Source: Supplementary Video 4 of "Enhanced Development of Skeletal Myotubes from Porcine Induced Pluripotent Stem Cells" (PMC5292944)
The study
The authors differentiate pig induced pluripotent stem cells, carrying an estradiol-activated MYOD1 fusion (MyoDER), towards skeletal muscle in culture using the GSK3B inhibitor CHIR99021 and 5-aza-cytidine, and test the properties of the resulting cells.

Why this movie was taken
It is one of several calcium recordings made with different stimuli. The cells are day 6 myotubes on coated glass, in a region that was mechanically quiescent before stimulation, loaded with the calcium dye Fluo-4 AM and perfused with 10 mM caffeine, a ryanodine receptor agonist. Perfusion was introduced about 1 s after image capture began. Single field of view, high-speed confocal fluorescence at room temperature, acquired at 27.56 frames/s and shown in real time. The pseudo-colour heat map runs from blue (low cytosolic calcium signal) to red then white (high). The printed clock runs from 0.0 to 32.2 s. No scale bar is given.

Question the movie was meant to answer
Does the cytosolic calcium signal in these myotubes change during caffeine perfusion, and if so when, where and with what pattern across the field?

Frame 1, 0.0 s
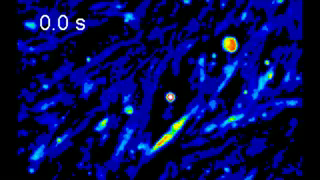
These elongated, roughly parallel cells are pig myotubes six days into MyoD-driven differentiation, and at this moment, before caffeine arrives, most of them have low cytosolic calcium. In skeletal muscle generally, SERCA pumps keep cytosolic calcium near 100 nM by loading it into the sarcoplasmic reticulum. Depolarisation is sensed by dihydropyridine receptors, which open ryanodine receptors so that stored calcium floods out and triggers contraction. Caffeine skips the voltage-sensing step: it sensitises ryanodine receptors to calcium, so they open at resting levels. The experiment therefore asks whether these young myotubes have both a filled store and working release channels.

Fluo-4 reports low cytosolic calcium along most of the aligned cells, in keeping with a mechanically quiescent region. The exceptions are a spindle-shaped cell or myotube segment with a much stronger signal, a few shorter segments at intermediate levels, and some compact round bodies. The round ones may be unfused, detached or dying cells rather than myotubes. One frame cannot tell whether the bright cells are steadily loaded or caught during a transient, and because Fluo-4 is not ratiometric, uneven loading or cell thickness could also explain these differences. Each cell's change from its own baseline will be the meaningful measure.

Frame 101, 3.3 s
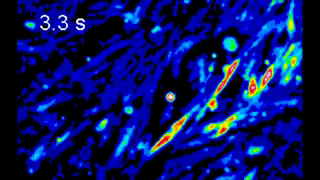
Calcium is already cycling in one myotube before caffeine can act, and now a wave of release begins on one side of the field. The spindle that began bright fires about every 0.5 s from the start of the recording, its Fluo-4 signal jumping at 0.2 and 0.7 s and on through 3.3 s, each time with a fast rise and slower fall. A thin cell at the far edge also gives a transient near 1.7 s. Mechanical quiescence therefore did not mean calcium silence, and the spindle's store and release channels work without the drug.

Against this background a second spindle-shaped myotube leads the new response: it creeps up from about 1 s, then climbs steeply after 2.2 s, together with a compact segment at its end. Between 3.0 and 3.3 s several neighbours rise almost together. The slow start and abrupt upstroke fit caffeine-sitised ryanodine receptors whose released calcium opens more receptors, implying filled stores. The leader's very early rise might still be spontaneous.

Cells on the opposite side remain near baseline, so caffeine is probably arriving unevenly, though differing maturity or spread between cells could also contribute. The large round body fades steadily, starting before caffeine, while the small bright one holds steady, so recovery from an earlier calcium rise or dye loss is likelier than field-wide bleaching.

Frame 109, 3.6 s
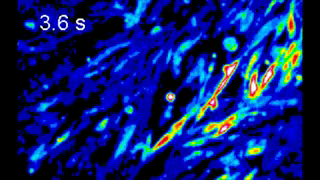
Calcium release is now spreading to cells that were silent, while the first responders go on filling their cytosol. On the quiet side, several thin, parallel myotubes leave baseline: Fluo-4 first rises in short patches at about 3.4 s, and by 3.6 s one myotube is raised along much of its length. Local ryanodine receptor openings may be recruiting neighbouring receptors along the cell, although a uniform rise crossing a colour step unevenly would look similar. This late, weak start supports caffeine reaching these cells later, but smaller stores or fewer receptors could also explain it.

Among the early responders, the leader and its end segment now form one continuous high-calcium stretch, and two neighbours also reach the top of the scale, which hides their true peaks. Release there still outpaces SERCA uptake. The spindle that began bright has fired again at 3.3 s and is starting to decline, so it is still following its own half-second rhythm rather than joining the surge. The far-edge thin cell gives a second transient near 3.5 s, about 1.9 s after its first.

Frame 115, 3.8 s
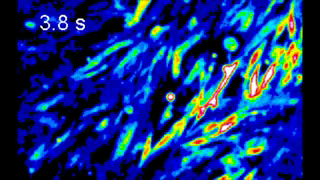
Caffeine-evoked release is now recruiting the middle of the field: within about 0.2 s, myotubes that had barely left baseline climb steeply, a bent one going from low to high Fluo-4 signal. Their parallel neighbours brighten along much of their length, and separate patches in one thin myotube join into a longer high-calcium strand. This fits regenerative release through ryanodine receptors, although a cell-wide rise across uneven thickness could also join patches. Cells at the far edge have changed little, so recruitment still runs broadly across the field, as expected if caffeine arrives unevenly.

The spindle that began bright is falling between two of its regular beats, while the myotube touching its end rises sharply. This fall matches those of its earlier cycles, so it reflects ordinary reuptake or extrusion after a transient and gives no sign that caffeine has emptied its store. The contrast with its neighbour shows that each cell follows its own calcium balance. The small bright round body stays steady, arguing against a field-wide brightness change.

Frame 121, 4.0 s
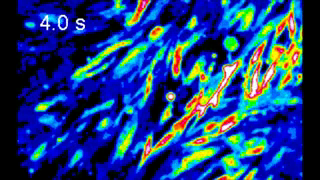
Calcium release has now reached the far edge, the last part of the field to respond. One spindle there climbs from low to fairly high Fluo-4 signal at its thicker end while its thin tail lags, and a neighbour brightens most at its opposite end. Either each cell starts where release sites are densest, or thicker parts simply contain more dye. These late, modest rises keep the spread across the field, as expected if caffeine is still arriving.

Mid-field myotubes are still accelerating: the bent one is now high, and the chain of segments leading to the first responder forms a nearly continuous high-calcium strand. They could be coupled or just responding in turn. The spindle that began bright belongs to this chain, and it fires again at about 3.9 s, so its own rhythm now rides on the general rise.

The thin far-edge cell with a tiny bright spot is clearing its second transient, gaps between cells stay dark, and the rim of the small round body, which is below the top of the scale, barely changes. Brightness is therefore not rising everywhere.

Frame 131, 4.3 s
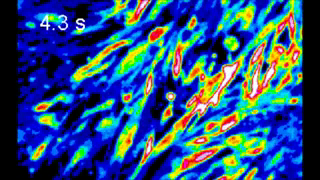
Release is still building in the late-responding myotubes while the earliest ones level off. At the far edge, the spindle's thick end reaches high Fluo-4 signal and its lagging tail begins to rise. The broad cell beside it goes from low signal, through one small patch, to being raised across most of its body within 0.3 s. That spread from a patch fits calcium recruiting neighbouring ryanodine receptors, though a cell-wide rise in uneven thickness remains possible.

Timing is not set by position alone. A compact mid-field cell jumps to high signal only in about the last 0.1 s, after cells farther out had responded, and a broad area beside the leader climbs late too. Local thresholds, probably store filling or receptor number, must add to any uneven caffeine arrival, so far-edge cells were not strictly last.

The spindle that began bright is declining from its 3.9 s beat, but more slowly than before, and the next beat is already overdue. Sustained calcium around it or caffeine-prolonged release may be stretching its cycle. The large round body, which had been fading, now brightens slightly in patches, so it too can release calcium.

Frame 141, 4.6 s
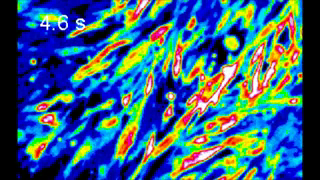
Caffeine is still recruiting new cells at the far edge, while those already responding there reach very high cytosolic calcium. The broad far-edge cell goes from moderate Fluo-4 signal to the top of the scale, matching the neighbouring spindle that started first, so release is faster in the broad cell. The spindle's lagging tail also keeps filling.

A previously silent spindle beyond them shows two faint patches at 4.4 s, which join along its length by 4.5 s and then brighten. Calcium may be spreading between release sites, or a cell-wide rise may be crossing the display threshold unevenly. A compact body nearby jumps from faint to high within about 0.1 s, in place, suggesting abrupt release, though a focus shift is possible.

The large round body now brightens across its whole area, so it probably is a living cell holding mobilisable calcium. The leader stays saturated, so any further rise or early decline there is hidden.

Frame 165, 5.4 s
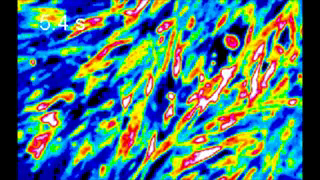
Calcium release is now broadening into cells that had barely responded, and most of these fill slowly. A wedge-shaped cell next to the bent mid-field myotube climbs from low to fairly high Fluo-4 signal over about 0.7 s, and a small oval far-edge cell starts later and rises gradually. The abrupt responders took only about 0.1 s, so these cells probably have smaller stores or fewer ryanodine receptors, though slower caffeine arrival would also fit. The far-edge spindle with two patches gains little more, suggesting weak release. Thin cells on the first-responding side also rise from baseline, so late recruitment is not confined to the far edge.

The large round body climbs steadily to high signal, strengthening the case for mobilisable calcium. Several early responders show slightly smaller saturated areas, possibly because removal is beginning to overtake release.

A bright mid-field spindle shifts along its axis after about 5.2 s, and a nearby myotube changes shape. Calcium-driven contraction is likely, but pulling by neighbours or perfusion flow could contribute.

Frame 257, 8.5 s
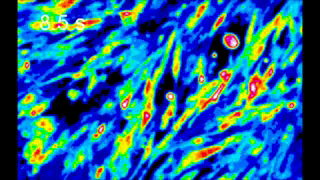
Calcium removal now overtakes release across most of the field. Fluo-4 signal holds near its maximum until about 6.0 s, then falls over the next 2.5 s, leaving only small saturated cores in the strongest myotubes. This decay is slower than the abrupt upstrokes and fits emptying stores with SERCA reuptake and membrane extrusion, perhaps helped by ryanodine receptor inactivation. Slow responders lag: the wedge-shaped cell peaks around 6.0 to 6.5 s before declining, and the large round body saturates by 6.0 s and starts to dim only around 8 s. Such different timing argues against bleaching or a field-wide focus change as the whole explanation, though movement may contribute locally.

The spindle that fired every half second before the surge shows no upstroke in this interval, although its signal drops well below the top of the scale. Its stores may be too depleted, or its release channels too inactivated, to cycle.

Contraction is now more convincing. A far-edge myotube's bulbous end separates from its elongated partner by about 6.2 s, and a dark gap widens as neighbouring cells are drawn away. The sheet is probably pulling apart at weak contacts, so either a myotube retracted or two touching cells parted.

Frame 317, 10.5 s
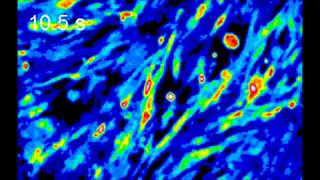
Calcium clearance continues in most myotubes, but two cells now rise against the trend, and they do so together with a sudden movement. Across the field, Fluo-4 signal falls smoothly, reaching about half of its surge by 9.5 s, and a long strand that was still saturated at its core drops to mid-high levels. The large round body also leaves saturation by about 9 s, so it too can lower its calcium, later than most myotubes. Clearance remains incomplete, with several cores still high, perhaps because stronger release or slower SERCA uptake keeps them loaded.

One mid-field myotube segment reverses: between about 9.5 and 9.6 s it steps from fairly high to saturated at its core and then stays high, while the next segment along the strand changes little. A small body nearby steps up in the same tenth of a second. At that moment thin neighbouring strands part and a gap stays open between them, so a sudden contraction or detachment probably thickened these cells or brought them into focus. The whole field also jolts sideways and back at 9.5 s, so an outside nudge could have released the strain. Renewed calcium release could coincide, but the signal alone cannot separate it from the movement.

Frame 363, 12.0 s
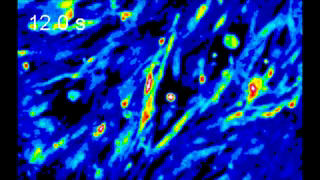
Calcium removal is now bringing broad, dimmer cells close to rest, while a few cells hold their load or begin to cycle. The wedge-shaped cell beside the bent myotube fades almost into the background, and the bent myotube itself drops from high to moderate Fluo-4 signal. One broad spindle falls from mid-high to low along its whole length, so its removal is cell-wide. The large round body, late to start, now clears steadily from high to moderate in 1.5 s. This fits SERCA reuptake or membrane extrusion after release wanes, though the frames cannot separate the two.

The mid-field segment that reversed keeps a saturated core, which favours lasting shortening or thickening, or continued leak that matches uptake. Its neighbour along the strand is not merely holding: its signal rises and falls about every 0.6 s, with peaks near 11.1 and 11.8 s. At about 11.4 s the spindle that had beaten before the surge gives its first clear upstroke since then, as does a thin cell near the first-responding edge. Release sites in these cells have recovered enough to fire again while caffeine is presumably still present. Near the field's edge, a bright patch extends away from an existing cell; this is probably movement, since the original patch weakens as it appears, but local release is possible.

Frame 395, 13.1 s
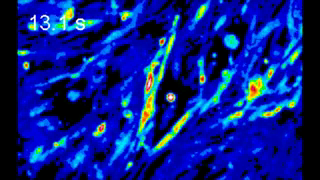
Calcium clearance continues at an uneven pace, but small repetitive release events are already running underneath it. The broad spindle that had dropped to low Fluo-4 signal breaks into faint patches and almost merges with the background. A compact mid-field cell goes from high to moderate in about a second, and the large round body falls steadily from moderate to low. Even the strongest cell on the first-responding side loses its saturated core. In these cells SERCA and membrane extrusion outpace release, although caffeine is presumably still present.

Other cells cycle. Near the edge of the first-responding side, the thin cell brightens at about 12.1, 12.7 and 13.1 s and dims in between, so the rise at 13.1 s is one of a series. The spindle that beat before the surge fires at 12.3 and 12.9 s, and the segment beside the reversed one keeps its rhythm of about 0.6 s. Repeats this fast, in cells that hold their position, point to calcium release and reuptake rather than movement into focus. The mid-field segment that reversed still saturates at its core, so its plateau has lasted about 3.5 s and fits sustained shortening or a persistent leak.

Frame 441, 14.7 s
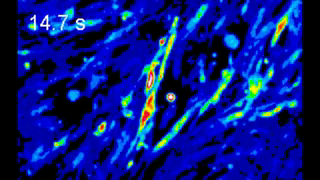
Calcium cycling now stands out against the slow clearance, with larger transients joining the small repetitive ones on the first-responding side. A long thin myotube running past the large round body jumps from near baseline to moderate-to-high Fluo-4 signal along its length at about 13.9 s, then returns close to baseline by 14.4 s. By 14.7 s, a separate spindle near the edge has leapt to high. Most neighbours stay put and keep dimming, so release in individual cells is likelier than a focus change. Stores in these cells probably still hold, or have regained, releasable calcium, with caffeine lowering the threshold; spontaneous action potentials could also trigger release. The half-second recovery implies fast removal, so slow decay elsewhere may reflect continued release.

The thin edge cell that brightened at 13.1 s fires again at about 13.6, 14.1 and 14.7 s, a steady rhythm of roughly 0.5 s. The spindle that beat before the surge keeps a similar pace without firing in step with it. The strongest cell on this side keeps clearing. The mid-field segment stays saturated, and the segment next to it still oscillates around a fairly high level, so its load is not constant.

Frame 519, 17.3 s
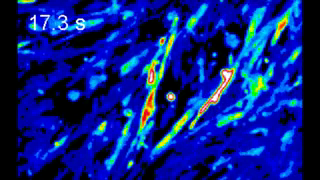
Slow clearance has given way to repetitive calcium release, now in both halves of the field, and the field-wide signal passes its minimum near 15 s, still above the starting level. The spindle near the first-responding edge is high at 14.7, 16.0 and 17.3 s and low in between, so its earlier jump was part of an oscillation of about 1.2 s. Elsewhere a long thin cell rises by 15.5 s and fades by 16.8 s. The triangular cell, the wedge-shaped late responder of the first surge, peaks near 16.4 s along with a thin process, then is almost at baseline by 17.3 s. Stores in these cells evidently refill or were never emptied. Caffeine-sensitised ryanodine receptors working against SERCA reuptake could produce such cycles; in engineered myotubes, one amphibian receptor type oscillates under caffeine and another gives a sustained rise (PMC2902508). Spontaneous action potentials could also do it.

The largest event is in a myotube on the first-responding side, probably the original leader. It climbs gradually, then steps up at about 17.0 s and saturates along its length by 17.2 s. Several thin neighbours rise within the same tenth or two of a second, so coupling or shared excitation is possible. The persistently loaded mid-field segment stays saturated, while a compact far-side cell keeps clearing.

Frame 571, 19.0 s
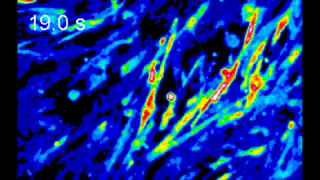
Repetitive calcium release now becomes partly synchronised on the first-responding side. Between 18.7 and 19.0 s, a long myotube beside the large round body goes from low Fluo-4 signal to saturation at its core, a neighbouring cluster reaches high signal, and several thin processes light up. A near-silent cell beside the small bright round body joins them. Such a fast shared rise suggests electrical coupling or common excitation on top of caffeine-lowered release thresholds, though chance overlap of independent oscillators is possible. A field-wide focus or brightness change is unlikely, because mid-field strands and most far-side cells barely change.

The large event in the probable leader is already waning, first at its bulbous end, while its middle stays saturated; removal or store depletion may differ along the cell. On the far side, a triangular cell jumps by 17.9 s, peaks near 18.1 s and is near baseline by 19.0 s, and a thin spindle nearby rises alongside it but more weakly. Late-responding cells therefore also retain releasable stores and can clear calcium within about a second.

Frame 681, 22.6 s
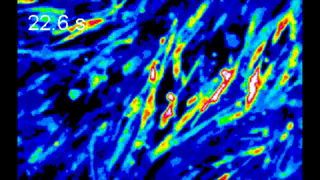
Calcium cycling is now widespread, and myotubes keep their own rhythms. At the far edge, a spindle that was almost silent jumps to the top of the Fluo-4 scale at about 19.4 s, fades by 20.8 s, fires again at 21.1 s and is low by 22.6 s, so its store releases and recovers within about 1.7 s. The triangular cell fires within 0.15 s of it the first time, but next time it leads by about 0.3 s, at 20.8 s, and then fires again at 22.0 s, ahead of the spindle. Its shorter interval of about 1.3 s explains the drift. Another far-edge cell fires beside the spindle at 21.1 to 21.3 s. Any electrical coupling or shared excitation is therefore inconsistent.

The synchrony at 19.0 s also loosens: the cluster beside the long myotube saturates and recovers about every 0.9 s from 19.7 s, so it and the long myotube are often at different phases. This favours local release-reuptake cycles, though independent action potentials remain possible. A small round cell by the far-side gap cycles fastest, about every 0.4 s. New cells also join in near the field's edge and mid-field. The leader's bulbous end saturates again from about 19.5 s, so its waning was temporary; its middle and the loaded mid-field segment keep saturated cores, showing sustained elevation beside the oscillations.

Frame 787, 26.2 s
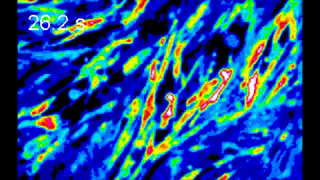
Calcium cycling is quickening in some late-responding far-edge cells, and on the first-responding side it becomes briefly collective. At about 23.8 to 24.0 s the saturated cluster, the long myotube, the bent myotube, cells beside the leader and thin areas between them step up together, the broadest shared release since the initial surge. So many cells rising within about 0.2 s suggests common excitation or coupling on top of caffeine-lowered thresholds, rather than chance overlap. Cultured rat myotubes can be electrically interconnected (PMC5095645).

At the far edge, the spindle jumps at 22.8, 24.1 and 25.8 s and falls between, while the triangular cell jumps at 23.6, 24.7 and 25.8 s, its interval shortening to about 1.1 s. The broad cell below the spindle builds slowly, jumps to high by 25.1 s, dips, then rises again, and a further neighbour fires at about 25.4 s. Repeated recovery within a second or two implies fast SERCA reuptake into a refillable store. Spindle and triangular cell are out of step until they jump together at 25.8 s, so shared timing looks intermittent.

On the first-responding side, the cluster dips at 24.4 s as its neighbour rises, then refills. The leader's bulbous end dips at 25.1 s and resaturates, so its load is fluctuating. The loaded mid-field segment persists.

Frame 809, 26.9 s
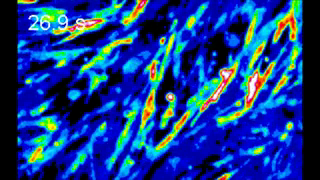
Calcium removal now dominates after the shared peak, but cells refill the cytosol on their own schedules. At the far edge, the spindle and triangular cell decline from high Fluo-4 signal. The broad cell below them, which jumped about 0.4 s after they did, is already falling from its peak near 26.2 s, and a further cell beyond it fires at about 26.4 s. Such a stepwise order could reflect delayed coupling or coincidence.

A small rounded far-side cell jumps at 26.3 and again at 26.6 s, falling between, so its cycle lasts only about 0.4 s. Such rapid, modest repeats suggest partial store release with fast reuptake; action potential-triggered release would also fit. The bent and branched cells fade, then rise again between 26.8 and 26.9 s, and the triangular cell starts up with them.

On the first-responding side, the saturated cluster loses its top-level core by 26.6 s and regains it abruptly at 26.9 s, as sudden ryanodine receptor release would do, while the long myotube beside the large round body, high near 26.2 s, slowly clears. The leader stays saturated. The compact cell by the small bright round body loses its saturated core, so some heavily loaded cells can still clear calcium.

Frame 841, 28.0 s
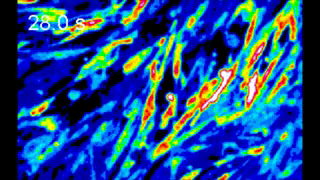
Calcium release regains the upper hand on the first-responding side and mid-field, while far-edge cells keep cycling out of phase. Beside the leader, segments with low-to-moderate Fluo-4 signal step up by 27.4 s and are high by 28.0 s. A broad mid-field cell reaches high signal near 27.3 s and again near 27.9 s, dipping only slightly between, so a new release can start before the last one has cleared. The compact cell by the small bright round body dips, then saturates again at 27.4 s, making its earlier clearance temporary.

At the far edge, the triangular cell peaks near 27.1 s and is clearing when a neighbouring spindle jumps at 27.4 s, high until about 27.9 s. The saturated cluster shrinks and regains its core at 27.4 s and again at 27.9 s, probably through rapid release and reuptake.

Around 27.8 to 28.0 s many first-responding cells step up together, including the cluster, the long myotube and segments beside the leader, while the compact cell falls. Shared excitation is likely, but not universal. Broad, thin areas between myotubes brighten with them; flat underlying cells may be releasing calcium, although scattered fluorescence from brighter myotubes could contribute.

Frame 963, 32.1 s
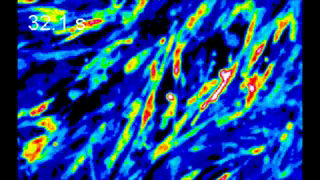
Calcium cycling persists to the end of the recording, with cells in the same neighbourhood running at quite different rates. On the far side, the triangular cell jumps at about 28.2, 29.2, 30.3 and 31.2 s and falls between, a rhythm close to 1 s. The branched cell touching it is high with it at 29.3 and 31.4 s but out of step at 28.0 and 28.7 s, so local coupling or shared excitation may be intermittent. A small round cell beside them is much faster, rising and falling about every 0.4 s throughout, so its release and reuptake turn over two to three times per cycle of its neighbours.

The broad cells at the far edge are high at the end but also dip repeatedly, with new rises near 29.2, 29.7, 30.8 and 31.5 s. Each starts before the last has fully cleared, so release refills the cytosol before SERCA has restored the resting level. On the first-responding side, the cluster regains its saturated core about every 0.7 s, and the leader's middle stays saturated while its bulbous end dips near 28.5 and 31.5 s. The broad, thin areas fade. Caffeine-sensitised release and reuptake could sustain all this after the initial surge, but without a caffeine-free control in this region these frames cannot exclude spontaneous activity.

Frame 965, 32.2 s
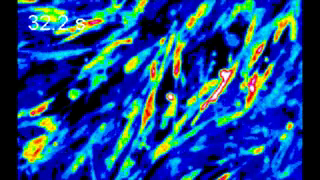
Calcium release is starting again in a few far-side cells as the recording ends. Within about 0.1 s, the branched cell's long arm rises from low-to-moderate to fairly high Fluo-4 signal along much of its length, and the small round cell nearby goes from low to moderate in place. The triangular part touching the branched cell gains only slightly. Such quick upstrokes fit caffeine-sensitised ryanodine receptors reopening on refilled stores, although an action potential could also trigger them. The near-shared start hints at common excitation, but two cells rising once could be coincidence, and the recording stops before the branched cell's peak can be judged.

The small round cell's rise comes on time for its regular cycle of about 0.4 s, so it needs no new trigger and weakens the case for a shared one. The spindle below these cells eases slightly and the leader stays saturated, so the restart is local and cytosolic calcium has not settled across the field.

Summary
Pig myotubes store calcium in the sarcoplasmic reticulum and release it through ryanodine receptors, which caffeine sensitises; SERCA and membrane extrusion then lower it. At the start most cells had low cytosolic calcium, but one spindle already fired about every 0.5 s and a far-edge cell about every 1.9 s. One myotube began rising at about 1 s and climbed steeply after 2.2 s. Neighbours followed from 3.0 s, and release crossed most of the field by 4.3 to 4.6 s. This order probably reflects uneven caffeine arrival plus local differences in store filling or receptor number. Cells shifted and separated from about 5.2 s, likely through contraction. Fluo-4 signal stayed near maximum until about 6.0 s, lost half its rise by 9.5 s and reached a minimum near 15 s, still above the start. Small repetitive events returned from about 11 s, larger transients from 13.9 s, and cycling was widespread from 19 s to the end. The field-wide signal then stayed raised. These cells therefore still held, or had refilled, releasable stores. The probable leader stayed saturated over part of its length from about 17 s.

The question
Yes: cytosolic calcium signal changes strongly during caffeine perfusion. A surge crosses the field between about 2.2 and 4.6 s (compare 0.0 with 4.3 s), most cells dim by 13 s, and oscillations follow (22.6 and 32.2 s). Nearly all regions respond, with different delays, amplitudes and rhythms. The cause is answered only in part. The surge is the best evidence for caffeine acting on ryanodine receptors: the same study's acetylcholine perfusion shows no such rapid field-wide surge, only activity building over tens of seconds, which makes flow alone less likely. The late cycling is weaker evidence, because the drug-free recording of an active region also cycles, about every 1 to 1.6 s, and two cells here cycled before caffeine could act. The baseline lasts only about 1 s, with no vehicle perfusion or receptor block. Saturation hides peaks, and movement distorts some local signals.

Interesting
First, one surge gives way to cell-specific cycling, with intervals from about 0.4 to 2 s. The spindle active before caffeine loses its rhythm after about 4.7 s and regains it from 11.4 s at nearly the same pace. Depleted stores or inactivated receptors could pause it, then refilling restart it; action potentials are another possible driver. I am confident of the cycling and the pause, not their cause. Tetrodotoxin, calcium-free medium, ryanodine and SERCA block, with a vehicle control, would separate these.

Second, many cells on the first-responding side step up together at 19.0, 23.8 and 27.9 s, more than independent rhythms would produce, then drift apart. Intermittent electrical coupling or shared excitation could do this; cultured rat myotubes can be electrically interconnected (PMC5095645). I am fairly confident of the shared events, not of their route. Gap-junction block, dye transfer and voltage imaging would test it.

Third, a mid-field segment stepped up at 9.5 s, just as a gap opened beside it, and stayed loaded for many seconds. Shortening or focus probably contributed, though calcium leak could sustain it; my confidence is moderate. A ratiometric or co-loaded inert dye and a contraction blocker would test this.

